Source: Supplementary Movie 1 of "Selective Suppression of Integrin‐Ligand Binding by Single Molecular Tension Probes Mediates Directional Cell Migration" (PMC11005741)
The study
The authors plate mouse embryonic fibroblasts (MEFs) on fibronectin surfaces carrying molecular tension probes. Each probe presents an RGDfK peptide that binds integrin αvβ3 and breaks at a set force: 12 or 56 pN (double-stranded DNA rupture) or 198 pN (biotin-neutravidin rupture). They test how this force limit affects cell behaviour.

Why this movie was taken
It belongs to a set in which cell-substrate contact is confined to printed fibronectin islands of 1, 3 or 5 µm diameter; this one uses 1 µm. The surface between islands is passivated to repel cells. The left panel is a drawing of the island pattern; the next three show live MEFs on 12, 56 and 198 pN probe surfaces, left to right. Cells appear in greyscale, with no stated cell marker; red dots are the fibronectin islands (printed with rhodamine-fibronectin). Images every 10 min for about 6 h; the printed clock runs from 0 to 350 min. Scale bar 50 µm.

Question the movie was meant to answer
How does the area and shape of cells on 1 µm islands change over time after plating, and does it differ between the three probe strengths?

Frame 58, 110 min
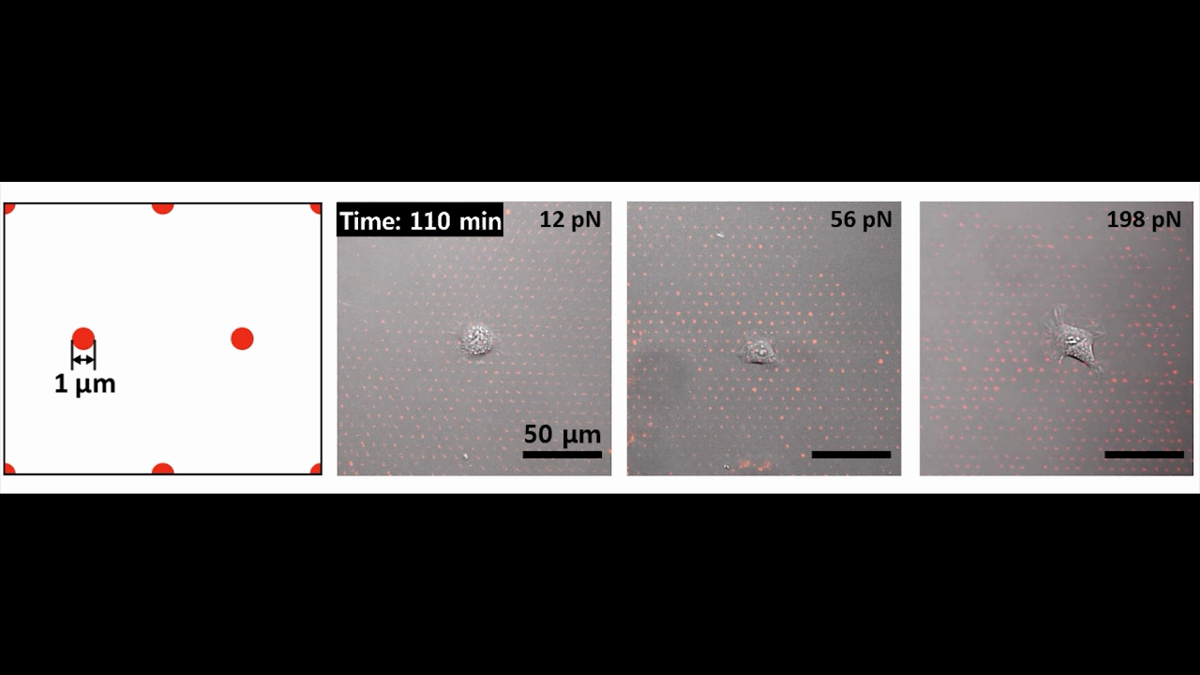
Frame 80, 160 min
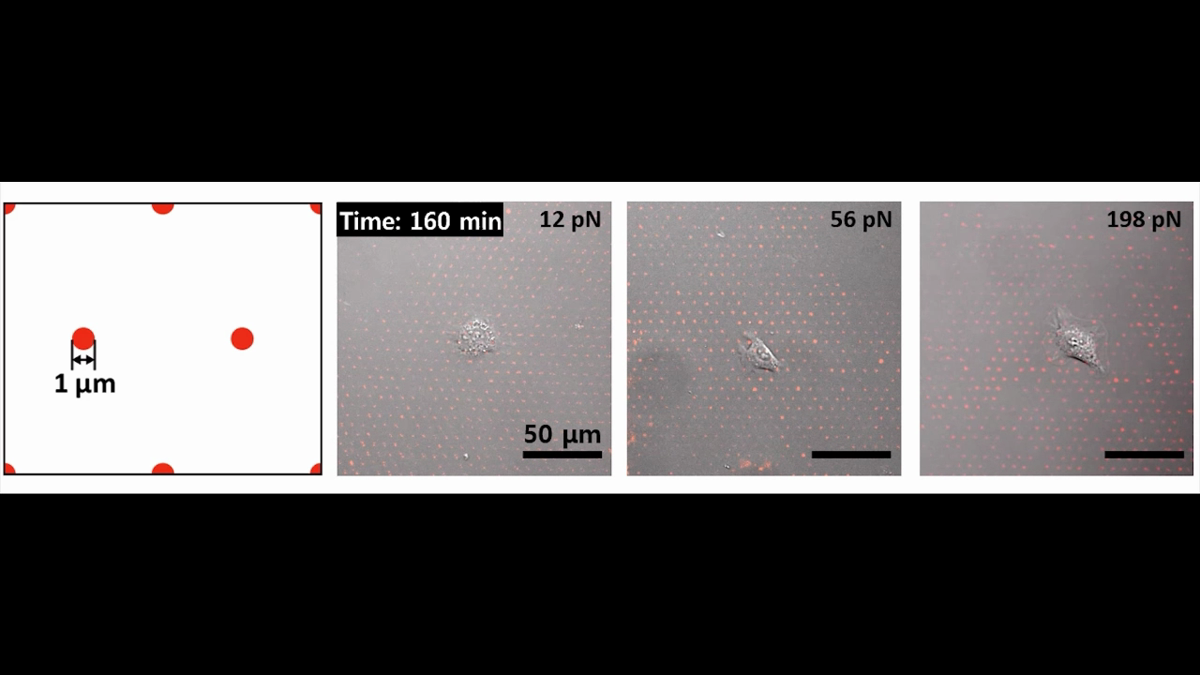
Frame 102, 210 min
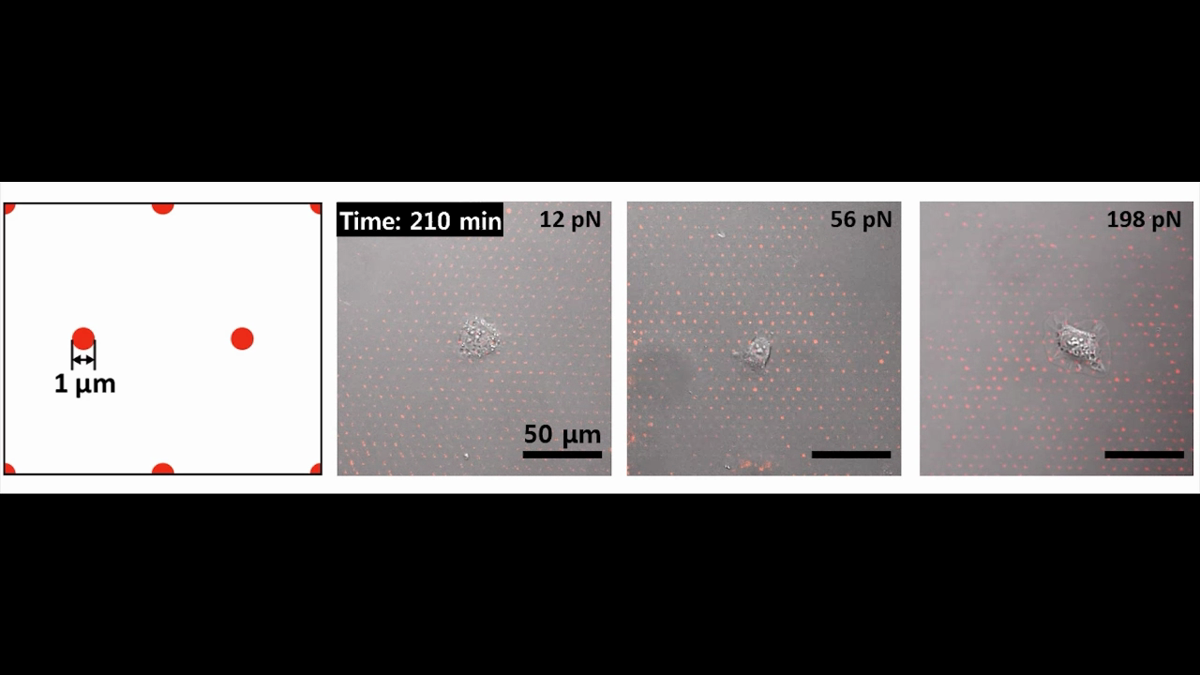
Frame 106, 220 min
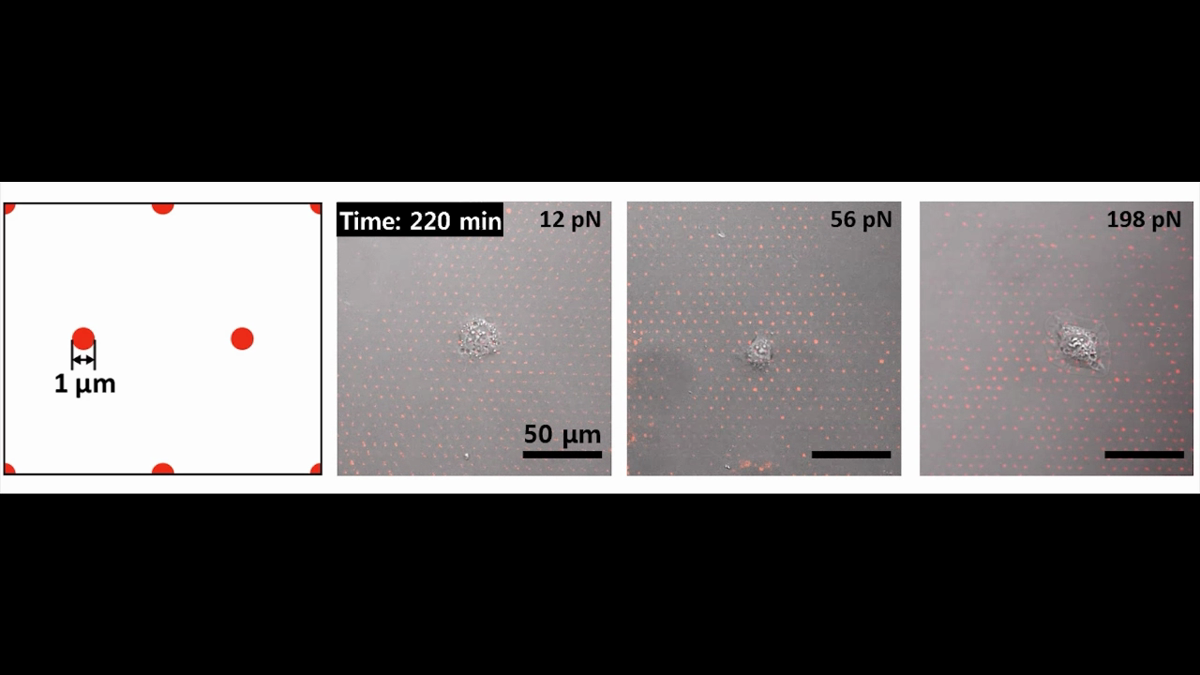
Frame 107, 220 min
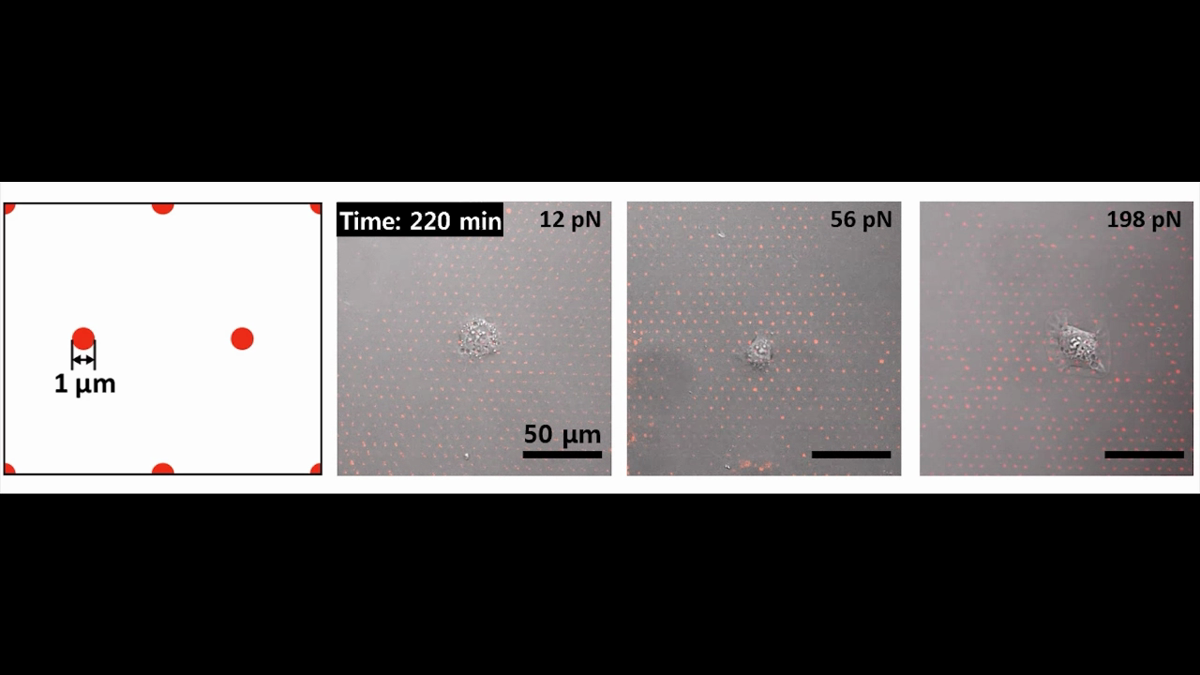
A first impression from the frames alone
A fibroblast on the weakest probe flattens and nearly doubles its area while staying round, without lasting corners. Seen: the refractile disc of 50-60 min becomes broader, lower in relief and granular from about 110-160 min, reaching roughly 25 µm across by about 210 min, with no long-lived corner. Known: the notes cite fibroblasts that stay spherical on 12 pN RGD tethers without a pattern (PMC9719539). Inference: many weak, short-lived contacts could share load around the perimeter, or the printed fibronectin itself (or secreted fibronectin) could carry load through α5β1 and bypass the RGDfK probe. Isotropic flattening may therefore need less force per bond than corner formation does. A dying, collapsing cell could also look flat and granular.

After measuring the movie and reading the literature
Fibroblast flattens and spreads while staying round
One mouse fibroblast (1 of 1 filmed on 1 µm fibronectin dots with the weakest force probe) grew its footprint about 1.7- to 1.9-fold in some 3.5 hours without elongating; the paper already plots this growth for more than 30 cells, and the cause of the roundness is untested.

What could not be tested comes first: no integrin was blocked, there were no probe-only islands, no viability dye and no height measurement. What follows describes one cell, and the cause stays open.

What the cell does. The 12 pN fibroblast starts as a bright disc about 20 µm wide. By 50-90 min a thin veil surrounds it; from about 100 to 210 min it loses relief and widens, then plateaus or shrinks slightly. Two thresholds give 369 to 682 and 322 to 541 µm² by 210 min; by the end the stricter one is only 1.42 times its start. Synthetic discs suggest the true peak rise is near twofold. Aspect ratio stays at 1.03-1.34 except in one early sampled frame, though the outline is ragged. Printed dots keep their width, and that measure responds to artificial blur, so focus alone is a poor explanation. Sideways movement is mostly field drift.

Is it alive? Filaments persist and texture keeps changing to the last new exposure. The texture test is weak, so death is unlikely but not excluded.

Does roundness belong to the weak probe? The counts do not support it. On 3 and 5 µm islands 0 of 2 live 12 pN cells stay round. The paper's fixed 12 pN examples on 1 µm islands have corners and its 56 and 198 pN examples are round. Within this movie all three panels grow, although the 198 pN cell does hold corners. On unpatterned 12 pN surfaces, Movie 4 shows round growth and Movie 8 shows it in part.

Why it can spread. Fibroblasts on RGD-only 12 pN tethers stay spherical (PMC9719539). Here the tether is attached by antibody, at 1% v/v, to fibronectin, and the authors say most integrins bind fibronectin directly at low probe content. They report that on 1 µm islands neither rate nor final area depends on the probe, in more than 30 cells per condition. Spreading carried by fibronectin is the simplest account, but inferred. Load sharing by many weak bonds fits the diffuse rupture in Fig 3 and is not excluded.

Is it new? The growth is plotted in Fig 2D and S4D. Unpolarised spreading on small sites is known for MEFs on sub-micrometre RGD squares (PMC3181263), and fibronectin-limited area from PMC9399860. What is left is one cell's shape. The useful next step is to score roundness over time in the existing 1 µm cells for all three probes.

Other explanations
1. Many weak 12 pN bonds share load (about 15%). For: diffuse whole-footprint probe loss and punctate vinculin on unpatterned 12 pN (Movie 4, Fig 3A, D, G, J). Against: RGD-only 12 pN tethers leave BJ-5ta fibroblasts spherical (PMC9719539), and at 1 µm the probe makes no difference to area. Can act alongside the leading account.
2. Dying or collapsing cell (about 8%). For: granular, low relief, never polarises, footprint shrinks late by about 7-15%. Against: radial filaments persist and growth lasts hours. Interior correlation between sampled exposures is 0.27-0.65 from frame 82 to 162, background 0.54-0.83. Weak evidence: early on the background was as low or lower (0.31-0.55), drift adds to early change, and moving granules in a dead cell would also decorrelate. Not excluded.
3. Focus shift only (about 2%). Against: steady dot width with a blur control and a wider outline. The dots report the substrate plane only.
4. DNA probe degraded, or secreted or serum fibronectin between islands (about 5%). The S3 legend says DNase removes probe dependence. Untested here.

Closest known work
Nearest: PMC11005741 (source, opened): same condition and same area growth. What is left as new is the shape of one cell.
PMC3181263 (opened): MEFs on RGD squares 0.25-2 µm with PLL-g-PEG; on sub-micrometre squares they spread extensively without polarising or stress fibres. Differs: 25% coverage, no force probe, effect below 1 µm.
PMC9399860 (opened): area follows total fibronectin, diluted or patterned, through β1; about 500 µm² at 5% on flat glass. Differs: no force probe; shape over time not in the passages read.
PMC9719539 (opened): RGD-only 12-33 pN tethers leave BJ-5ta cells spherical; α4β1 ligand gives round spread cells at all tolerances. Differs: no fibronectin beneath the probe.
PMC6310885 (opened): isotropic spreading in 40% of Vero cells, irregular shape after 20 min; MEF kinetics similar. Differs: uniform substrate, much faster.
PMC4923853 (opened): MSCs round on 2 µm dot arrays, but the arrays had a round border.

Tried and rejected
First segmentation was mis-centred, clipped the 12 pN cell and showed no growth; redone centred and calibrated. First drift script failed; rerun. The 'debris' focus test hit the scale-bar text and was dropped; replaced by dot width with a blur control. Same-movie comparison: 56 pN 314 to 605 µm² (but only 355-515 through most of the movie, the rise coming at the end), 198 pN 617 to 1160 µm² (mostly within the first 90 min, about 15% by frame 171 beyond that). So 3 of 3 panels grow, with different time courses. The 56 pN cell also ends at aspect ratio 1.05, with an irregular outline (circularity 0.67). The contrast that does favour the first reader: the 198 pN cell holds corners (aspect ratio up to 1.7, strict mask 2.45) and the 12 pN cell does not. Movie 4 and 8 outlines include shadow or track overlay and are approximate.

